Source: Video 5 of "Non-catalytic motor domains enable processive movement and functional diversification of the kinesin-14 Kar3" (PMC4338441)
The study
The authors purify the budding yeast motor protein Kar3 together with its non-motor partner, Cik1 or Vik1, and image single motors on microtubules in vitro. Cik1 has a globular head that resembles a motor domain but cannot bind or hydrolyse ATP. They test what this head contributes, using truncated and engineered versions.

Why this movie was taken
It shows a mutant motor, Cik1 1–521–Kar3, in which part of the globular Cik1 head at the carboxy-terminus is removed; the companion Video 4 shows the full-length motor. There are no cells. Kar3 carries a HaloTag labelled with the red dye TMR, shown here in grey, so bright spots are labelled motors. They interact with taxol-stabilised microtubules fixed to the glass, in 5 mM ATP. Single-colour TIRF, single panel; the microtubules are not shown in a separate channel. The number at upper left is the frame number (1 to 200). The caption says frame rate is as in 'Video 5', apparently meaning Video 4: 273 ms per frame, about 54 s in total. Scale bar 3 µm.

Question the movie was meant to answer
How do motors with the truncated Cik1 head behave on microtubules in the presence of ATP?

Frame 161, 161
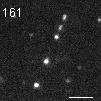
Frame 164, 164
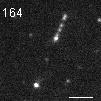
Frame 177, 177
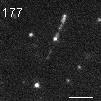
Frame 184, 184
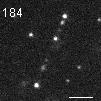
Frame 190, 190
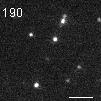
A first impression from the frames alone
Rare, very fast slides suggest a second mobility state rather than one diffusion constant. Seen: a thin streak about 1.2 µm long lies along the track within one exposure at 177, and is followed by two separated signals at 178 and an outward shift at 179 (note 18). Streaks also appear at 46, 128 and 152, and a possible 0.8 µm slide ends at 65. Calculation: with the 0.01-0.02 µm²/s given in the summary for well-followed motors, the RMS step in 273 ms is only about 0.1 µm, so a 1.2 µm excursion is far outside that behaviour. Inference: the dimer may switch between a slow, firmly held state and a brief fast-sliding state, for example with the nucleotide state of the single Kar3 head or with the number of lattice contacts. Slow tracks are easier to follow, so the slow estimate is biased and the fast state could be undercounted.

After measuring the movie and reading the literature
Brief fast sliders among slow mutant motors
Faint motors do appear on the microtubule for about a second and slide faster than the motors that stay, but the key 'streak' is a new molecule beside a motor that did not move, and one motor switching between slow and fast states is not shown.

The movie shows a yeast kinesin-14 with a truncated non-catalytic head diffusing on one microtubule in ATP. The first reader inferred from thin streaks that a single motor can switch from slow diffusion to a brief fast slide.

Two limits come first. The tests that would settle this (millisecond imaging, single isolated dimers, other nucleotides) cannot be run on this file. The switching test that could be run gave no support: 4 of 17 starts or ends of lasting tracks join a fast transient, where 2.1 are expected by chance (p = 0.17).

The frame-177 streak is real signal but was misread. The dim motor said to slide stays at 4.4 µm, and a second faint signal appears 0.9 µm away, moves 0.13 and then 0.42 µm, and is lost. Whether it is blurred depends on how background is fitted. The smear at 152 is a better slide, but its light exceeds that of the spots before and after, so more than one molecule is likely. Frames 45-47 and 127-131 hold several molecules.

A narrower point survives. There were 40 multi-frame transients on the track and none in six off-track strips. Of these, 31 remain after cleaning, with D 0.129 µm²/s (0.095-0.179), against a mean of 0.018 for 15 lasting tracks. Part of this contrast comes from sorting by duration, and two dim lasting tracks reach 0.04-0.05, so the mobilities may be graded. Wild-type motors also show transients, 11-12 after cleaning, but their D is too uncertain to compare.

The cause is untested. Weak ADP-like binding fits: in the paper the sister mutant diffuses about tenfold faster in ADP than without nucleotide. Motor number fits too: the paper reports complexes of one to four or more wild-type heterodimers, larger ones running further, and here brighter tracks diffuse more slowly.

The authors already hold most of this. Figure 3B shows the streaks without comment. Their MSD of this mutant gives D near 0.05 by my reading, so the finding's slow estimate was low for the ensemble. Figure 8 and the Discussion propose alternation between held and diffusing states. What is left is a separation of brief fast and lasting slow signals in one movie of one microtubule. Brief fast diffusion is present; the 1.2 µm slide by one motor is not; switching within a motor is unproven.

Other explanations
1. ONE LASTING MOTOR SWITCHES STATE (first reader's inference), about 15%. For: a fast signal at 131-136 adjoins a slow track at 137-148; tracks 1-127 and 152-200 have excess kurtosis (p = 0.0065, 0.004) and 1-127 uneven step variance (p below 0.0005). Against: those two tracks respectively cross neighbours and include a bright spot settling; 9 of 11 tested tracks show kurtosis compatible with one D, though 109-141 is borderline at p = 0.05; ends join transients no more than chance (4 of 17). The link cap censors large jumps, so this is a weak negative.

2. SEVERAL MOLECULES OVERLAPPING, about 60% for 45-47, 127-131 and 152. For: multiple peaks; light at 152 exceeds the frames before and after.

3. FREE MOTORS PASSING THROUGH THE FIELD, about 15% for one-frame events. For: off-track puffs are visible and off-track strips give 10-25 single-frame detections each. Against, for longer events: 0 multi-frame in six strips.

4. DIFFERENT MOTOR NUMBER OR COMPOSITION, about 35% as the main cause. For: Spearman -0.55, p = 0.03, n = 15; oligomers in Fig 2 supplement 2. Against: most bleaching is one-step in Fig 2 supplement 1; mutant oligomer state was not measured here.

5. ONE D WITH TAIL EVENTS. Below 5% with D 0.015 (step above 0.5 µm, p about 3e-8). With the authors' D of about 0.05, p is about 0.0025 per step; 10 of 31 events having a step above 0.4 µm is still more than expected, but these were selected for being short and mobile, so about 15%.

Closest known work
Nearest, opened: PMC4338441 (the source). Same: assay, motor, ensemble MSD of this mutant, nucleotide-dependent diffusion in a sister mutant, and a model alternating tight and diffusive weak states. What is left: splitting this mutant's motion in one movie into lasting slow and brief fast signals, with separate D values. 
PMC5992172 (opened, keyword passages): Ncd kinesin-14 slips on diffusive tails; same kind of weak attachment, different motor and geometry. 
PMC2644789 (opened, keyword passages): kinesin-1/kinesin-3 chimeras and diffusive head search; no two-mobility measurement in the passages read. 
PMC10281266, PMC3544905, PMC4877575: search openings only; related motors, no such result seen there.

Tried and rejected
- My first claim that wild-type transients are less mobile (RMS 0.144 vs 0.242 µm): withdrawn, the wild-type D changes from 0.04 to 0.26 with the linking cap. 
- Two-D mixture on lasting tracks was strongly favoured (BIC gain 177), but that set includes immobile spots and tracks of differing D (LR 738, df 20), so it does not show switching. Within transients a second D was not supported (BIC -8.7). 
- Motion blur at 177: present without a baseline, gone with one. 
- Injected dim diffusing spots were found in 99-100% of frames up to D 0.11 and 69-97% at 0.5-1.0, so very fast sliders are under-counted, as the first reader suspected. 
- 161 and 184-185 look like landings or passing molecules.

